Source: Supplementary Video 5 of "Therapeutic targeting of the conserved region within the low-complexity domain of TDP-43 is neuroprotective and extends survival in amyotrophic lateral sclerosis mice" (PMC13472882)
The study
The authors examine a short conserved region of TDP-43, an RNA-binding protein that is normally mostly nuclear, and a small molecule chosen to bind it, using cultured cells, neurons and mice. Part of the work looks at TDP-43 condensates in the cytoplasm and their relation to organelles.

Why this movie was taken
It is one of a set pairing TDP-43 condensates with different organelles in live HEK293 cells. The cells express EGFP–TDP-43ΔNLS (green), human TDP-43 with its nuclear localization signal inactivated so that it builds up in the cytoplasm. Lysosomes are labelled with a TagRFP lysosome marker (shown purple). No drug or stress treatment is mentioned for this movie. Single panel, confocal live imaging at 37 °C. The movie plays at six frames per second; no clock is printed. The methods give one image every 1.76 s for 5 min for condensate and mitochondria imaging; whether this also applies here is not stated. Scale bar 2.5 µm.

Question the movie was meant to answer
How do TDP-43 condensates and lysosomes behave relative to each other over time, and do they associate?

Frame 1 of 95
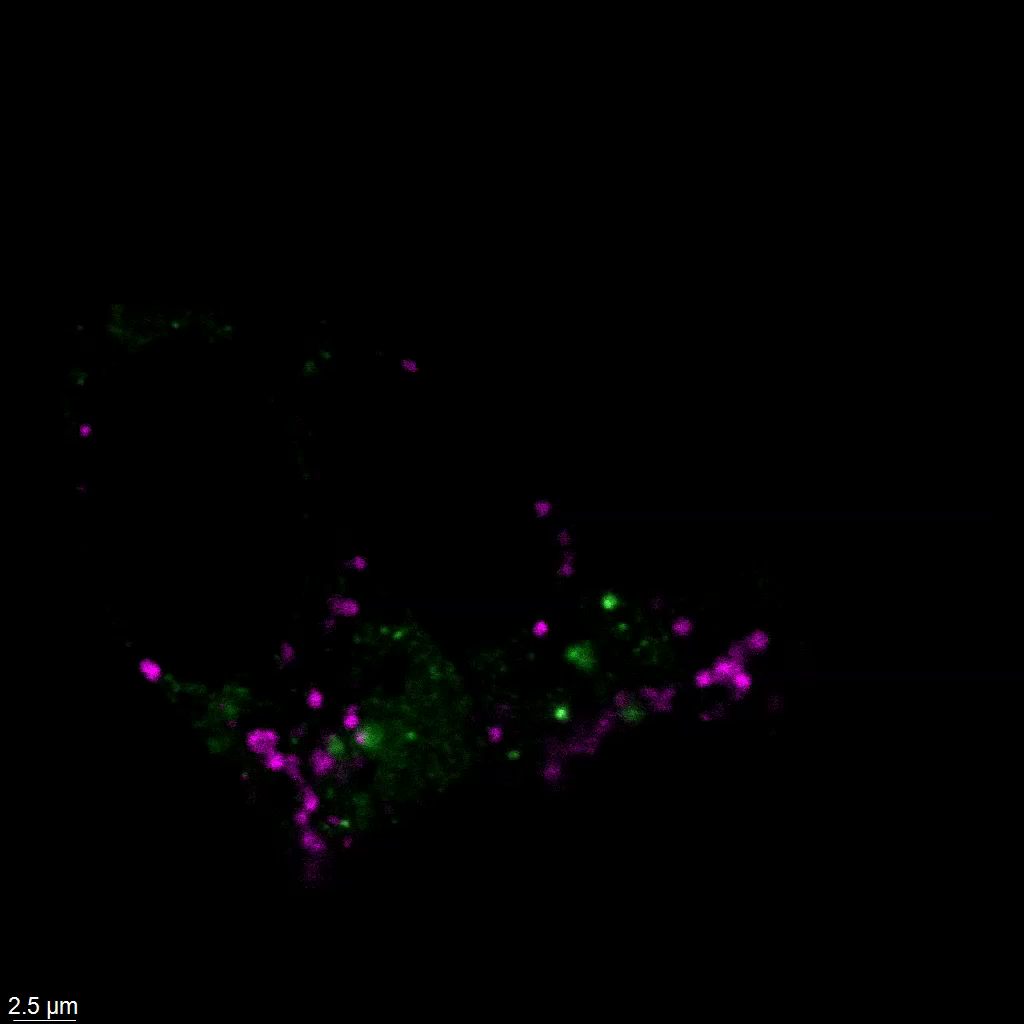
TDP-43 normally shuttles but stays mostly in the nucleus, where it binds RNA and regulates splicing. With its nuclear localization signal inactivated, EGFP–TDP-43ΔNLS is poorly imported and builds up in the cytoplasm, where self-association and RNA binding can concentrate it into condensates that have no membrane. Lysosomes are acidic, membrane-bound degradative organelles that motors carry along microtubules and that can fuse or tether to other structures. The movie asks whether the two merely share crowded cytoplasm or stay attached, move together, or end with lysosomes taking up TDP-43.

At the start, TDP-43 exists in two states: a faint, granular pool and compact condensates, the brighter ones roughly half a micrometre to one micrometre across. The large dark area bordered by sparse puncta is probably a nucleus lacking the mutant protein, though no nuclear marker confirms this. Lysosomes occur singly and in chains or clusters on both sides of the granular pool. Most of the brightest condensates have no lysosome against them, but one at the edge of the pool abuts a lysosome with slight signal overlap, and a few others lie close by. At this resolution, overlap in a single frame could be contact, stacking in depth or uptake; only persistent joint movement would favour tethering.

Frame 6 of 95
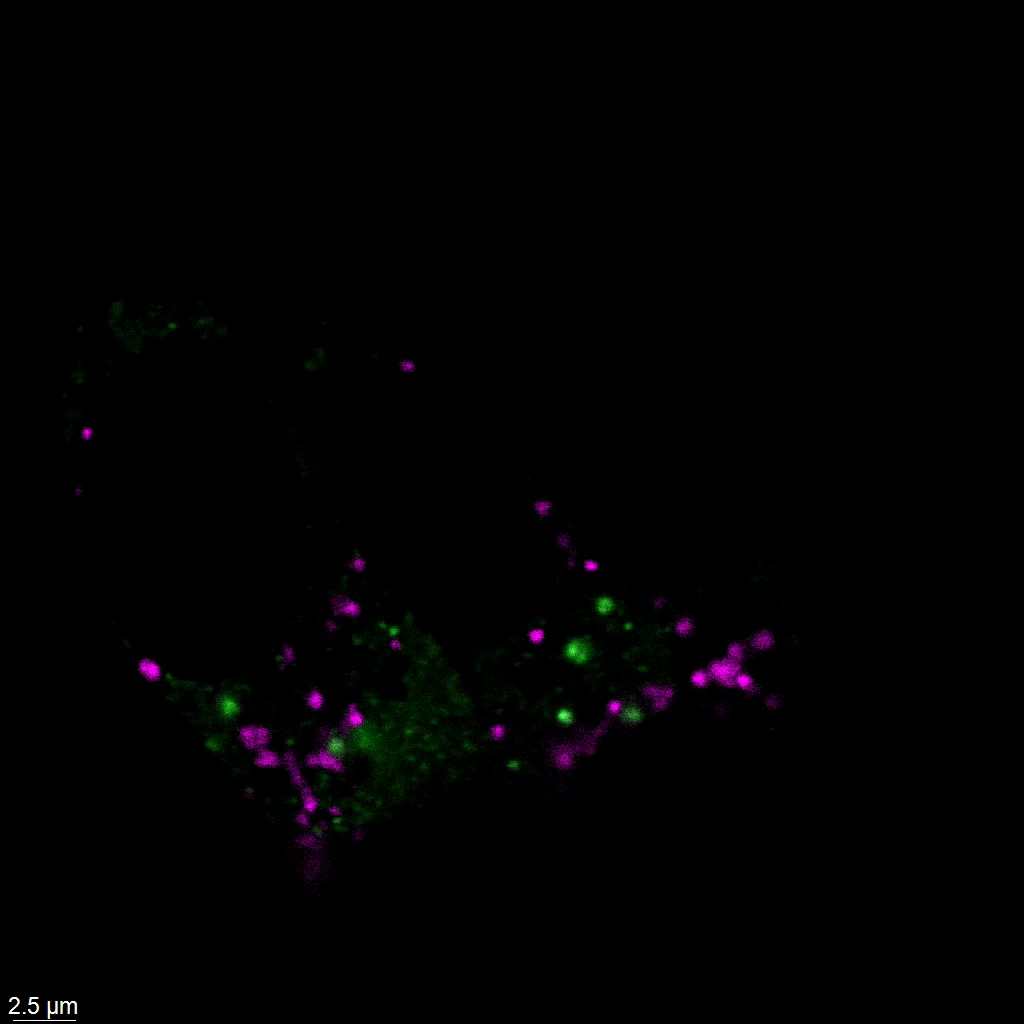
Lysosomes rearrange more than the larger TDP-43 condensates, and the clearest starting contact does not last. The condensate at the edge of the granular pool is now dimmer and more diffuse, and the lysosome signal overlapping it is gone. They may have separated, or one or both may have left the focal plane; either way, this pair gives no support for stable tethering. Its neighbouring condensate brightens while staying between lysosomes, and a condensate on the far side of the pool still lies beside the lysosome chain, where a compact lysosome is now bright next to it.

Isolated condensates barely move, whereas the lysosome cluster left of the pool loosens and a bright lysosome appears near the upper condensate, probably by transport or movement through focus. One hazy TDP-43 patch left of the pool becomes a brighter, compact body, and another looks rounder; coalescence or refocusing could explain both. Because the image changes in a single step, individual paths and speeds cannot be traced.

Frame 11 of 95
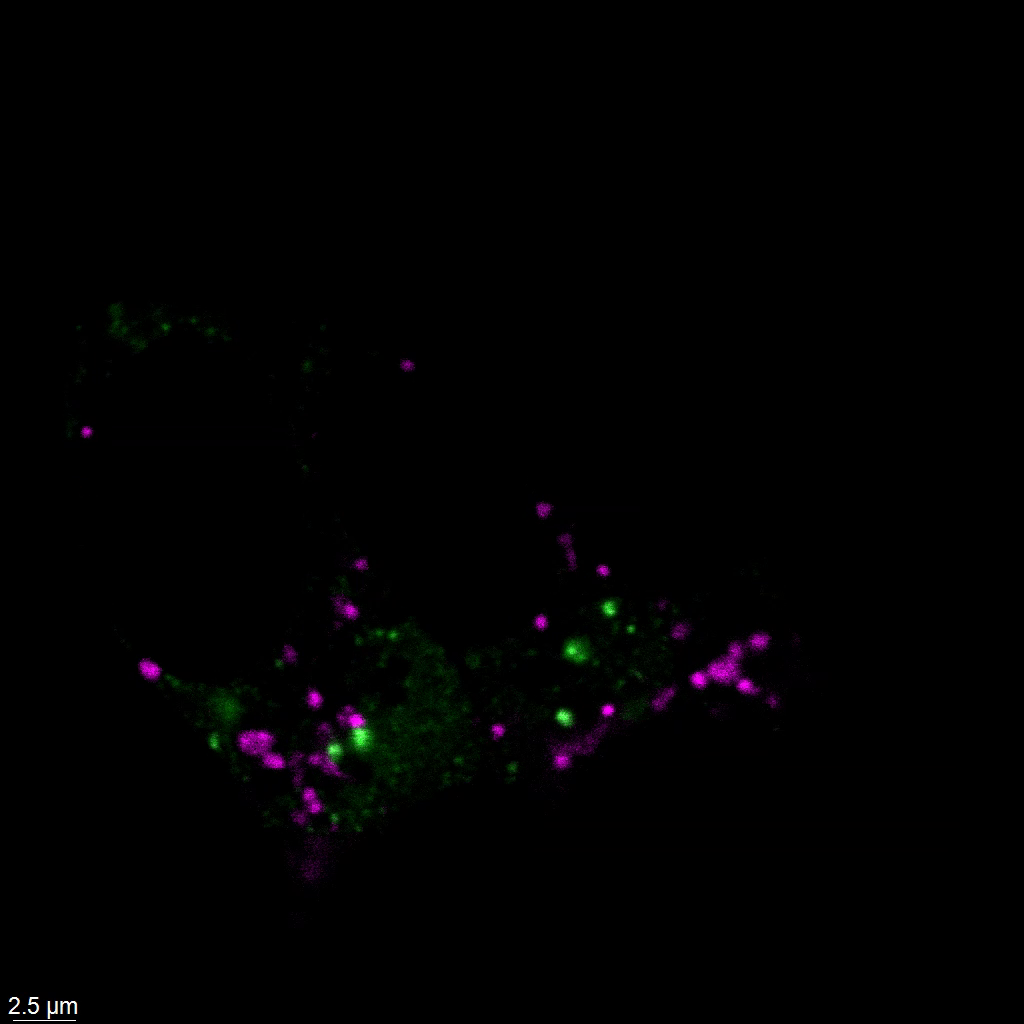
The TDP-43 condensate at the edge of the granular pool is compact and bright again, now touching a bright lysosome with slight overlap at their border. It regained its intensity in place within one image step, so its earlier dimming was more likely a drift out of focus than dissolution. That weakens the earlier reading of this pair as separated: contact may have persisted out of plane or re-formed, perhaps with a different lysosome.

The opposite happens on the far side of the pool, where the condensate beside the lysosome chain fades almost completely while its neighbouring lysosome stays bright. The two therefore do not move through depth as a unit, which argues against tight attachment there. The large isolated condensates hold position with no lysosome against them, while nearby lysosomes shift by a few tenths of a micrometre and the left-hand chain breaks up, probably through short microtubule-based movements. So far contacts look local and changeable, and no lysosome visibly engulfs TDP-43.

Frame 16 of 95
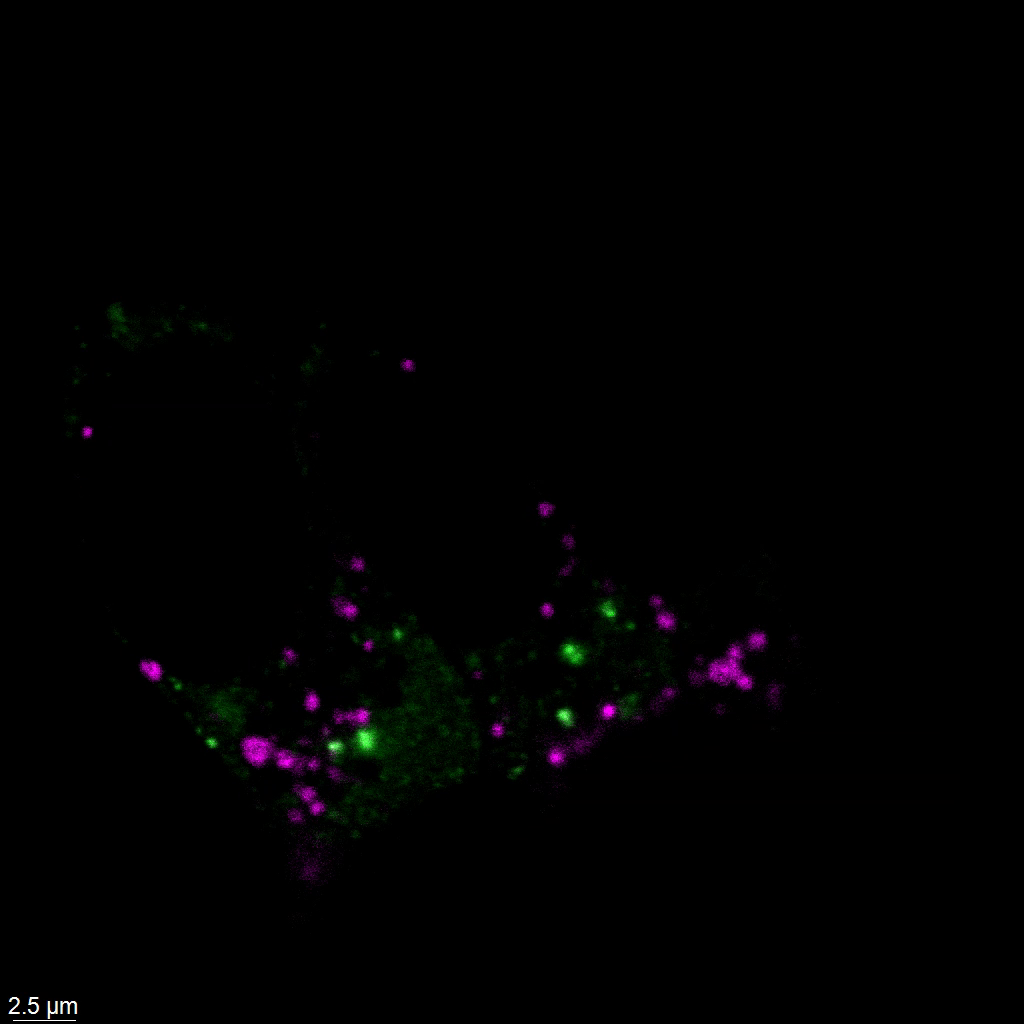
Lysosomes keep exchanging positions around TDP-43 condensates that stay nearly in place. At the edge of the granular pool, the condensate and its bright lysosome both shift about 0.2 µm sideways, but their centres move apart from roughly 0.7 to 1 µm and the overlap is lost. Nearby structures do not all share this shift, so a loose link is possible, though one step cannot distinguish it from local cytoplasmic flow. The neighbouring condensate still has lysosome signal along its border.

On the far side of the pool, the faded condensate faintly reappears in place beside its unmoved lysosome. It had therefore probably moved in depth, not dissolved. Because the lysosome stayed bright throughout, the two did not move in depth together, which still argues against tight attachment. The largest isolated condensate becomes two-lobed with no lysosome touching it, perhaps through rearrangement, joining of two bodies or rotation. Several free lysosomes move about half a micrometre, probably on microtubules, without carrying a condensate along. Contact therefore looks frequent but adjustable, with no sign of uptake.

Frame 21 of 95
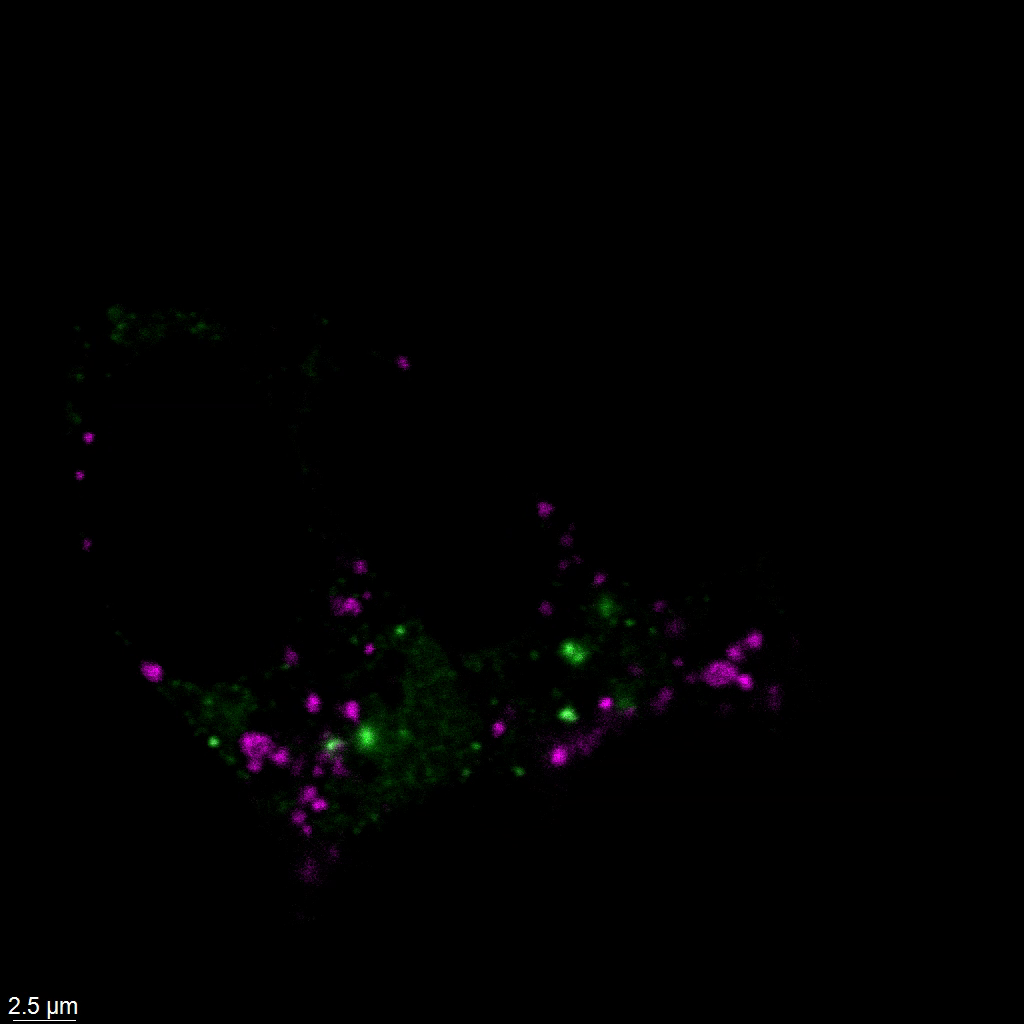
The TDP-43 condensate at the edge of the granular pool behaves more like a neighbour of its lysosome than a partner. It stays nearly in place while the lysosome shifts about 0.4 µm, widening the gap between their centres to about 1.2 µm. This weakens the loose link suggested earlier. The adjacent condensate is the better candidate for lasting association: lysosome signal still overlaps its border and now flanks it on several sides, though crowding could produce this without tethering.

The largest isolated condensate keeps two lobes in the same orientation, making brief rotation less likely. If these are joined bodies, they have not yet relaxed, but only one image step has passed, under 2 s if the stated interval applies, so this says little about viscosity. The upper condensate turns hazy in place while the other bright condensates stay sharp, so it has probably moved in depth by itself.

Two small lysosomes appear along the rim of the large dark area, with no condensate alongside, by transport or by entering focus. No lysosome visibly takes up TDP-43.

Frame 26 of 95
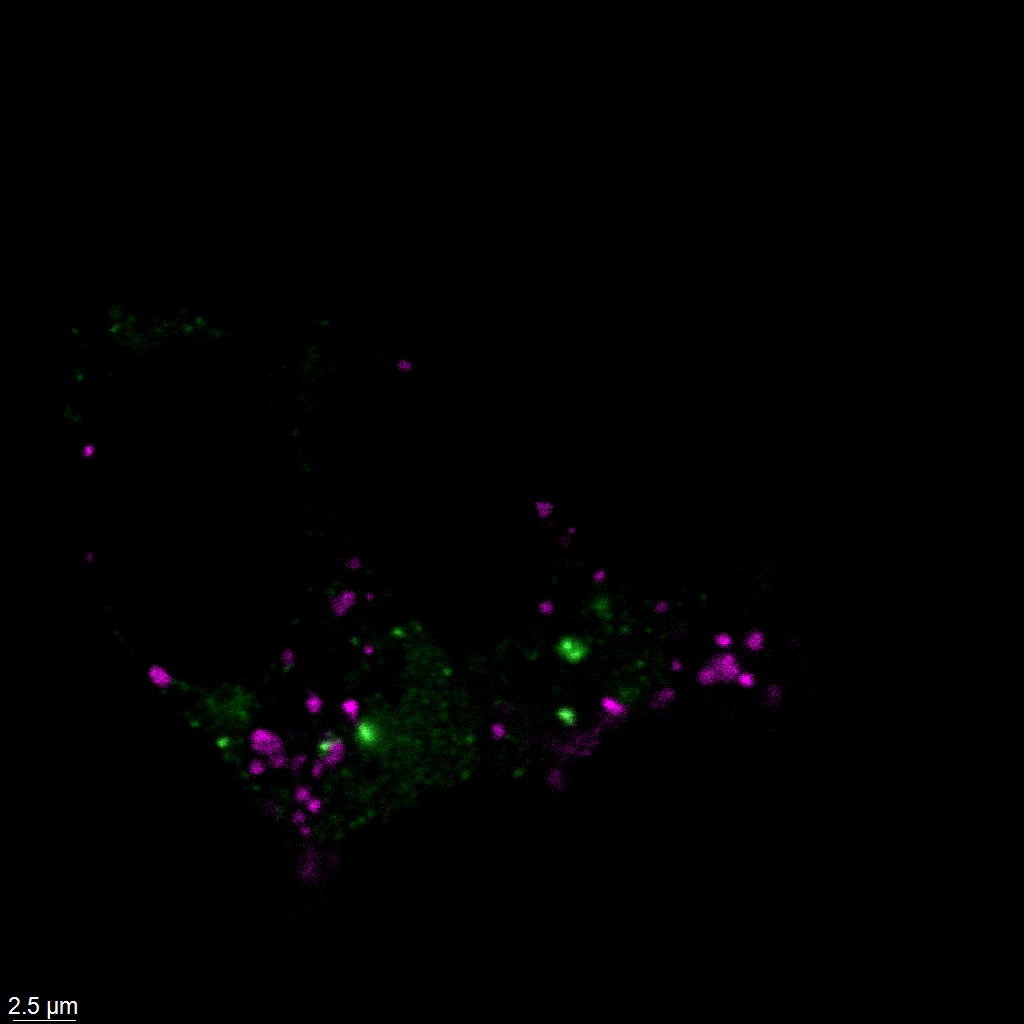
The condensate next to the one at the pool's edge strengthens its case as the best association. The scattered lysosome signal around it gathers into a larger, brighter body, and TDP-43 sits against one side of it with partial overlap. Lysosomes may have clustered or fused there, or one may have come into focus. The brightest TDP-43 remains at the lysosome's margin, which suggests docking more than uptake, though overlap in depth remains possible.

The pool-edge condensate and its lysosome keep their spacing of about 1.2 µm, and the lysosome now tapers toward the condensate. I called them neighbours too firmly: a loose link remains possible.

Near the left cell edge, a small condensate, the large lysosome cluster and a separate lysosome all shift inward by about 0.3–0.4 µm. Because they lie apart, cytoplasmic flow or edge movement probably carries them, so joint movement alone does not prove tethering.

The largest condensate looks somewhat rounder but stays uneven inside, consistent with slow relaxation.

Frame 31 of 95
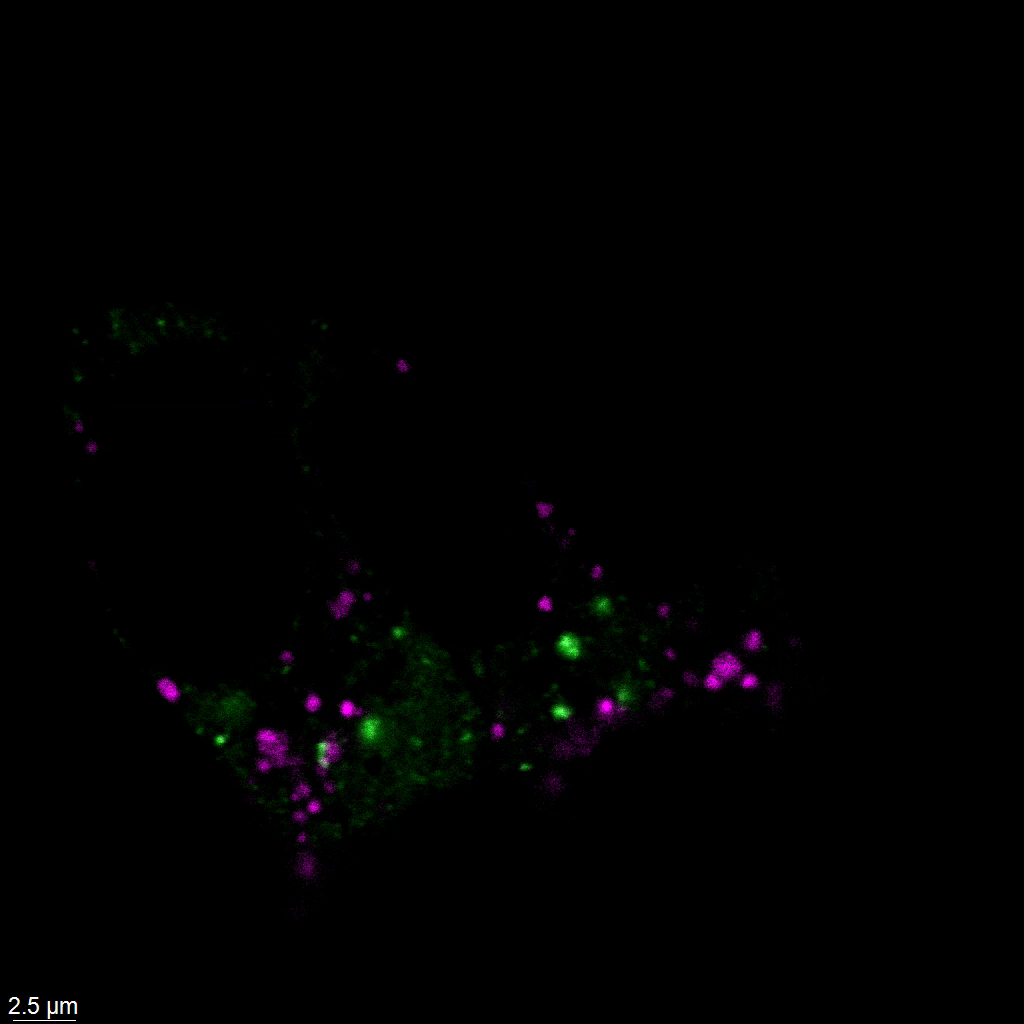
The TDP-43 condensate beside the one at the pool's edge remains against its lysosome and now spreads along it. Its TDP-43 changes from a compact body to a strip about 1 µm long on the same side, with the strongest overlap at the lower end. This could be a soft condensate wetting or deforming against the lysosome, or two small condensates lining up there. The TDP-43 stays largely at the margin, which favours surface contact over uptake, though overlap in depth is still possible. A fainter TDP-43 punctum also keeps its place beside a small lysosome above the left cluster.

The pool-edge condensate grows hazier, while its lysosome stays about 1.2 µm away and loses its taper, weakening the suggested link.

The lysosome at the left cell edge moves about 0.6 µm inward while the nearby small condensate barely shifts, so they are not carried as a unit. Across the pool, both bright condensates and several lysosomes shift together by roughly 0.2 µm, probably through cell or cytoplasmic movement. The largest condensate is more compact, consistent with slow rounding.

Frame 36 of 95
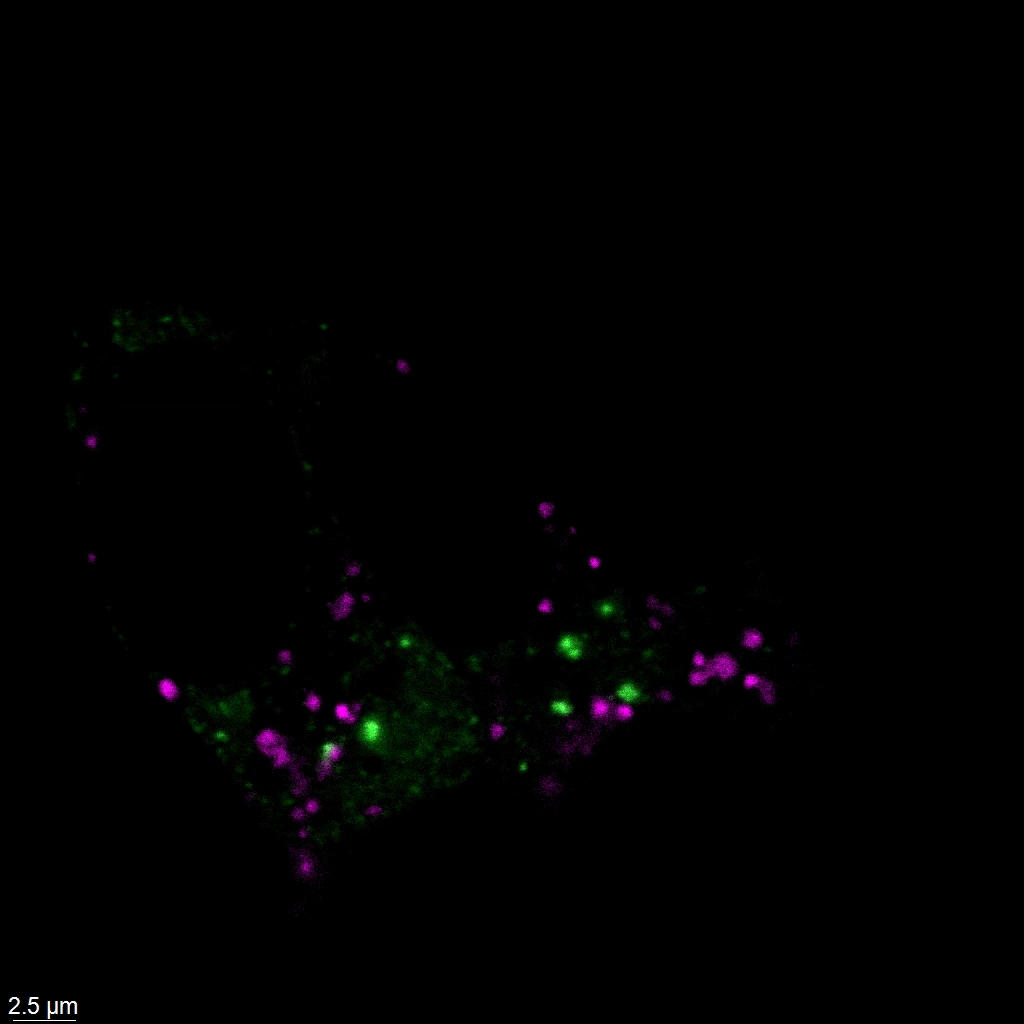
The far-side TDP-43 condensate now lies against a lysosome, but probably not the same one as before. It regains a compact, bright form almost in place, again suggesting that it had only left focus, and a second bright lysosome appears directly beneath it. Its earlier lysosome neighbour shifts slightly away, from about 1 to 1.3 µm between centres. Lysosomes may therefore take turns at a nearly fixed condensate, though the newcomer could have risen into focus.

The best-associated condensate in the left-hand group stays docked while its strip draws back into a compact cap on the same side of the lysosome. Shape change without loss of contact fits a deformable contact, but two small bodies shifting through focus would look similar.

The largest condensate shows two lobes again, so I read its rounding too confidently; incomplete fusion or a viscous, gel-like interior is more likely. Lysosomes in the far-right cluster rearrange by about half a micrometre with no bright condensate attached, and no uptake is visible.

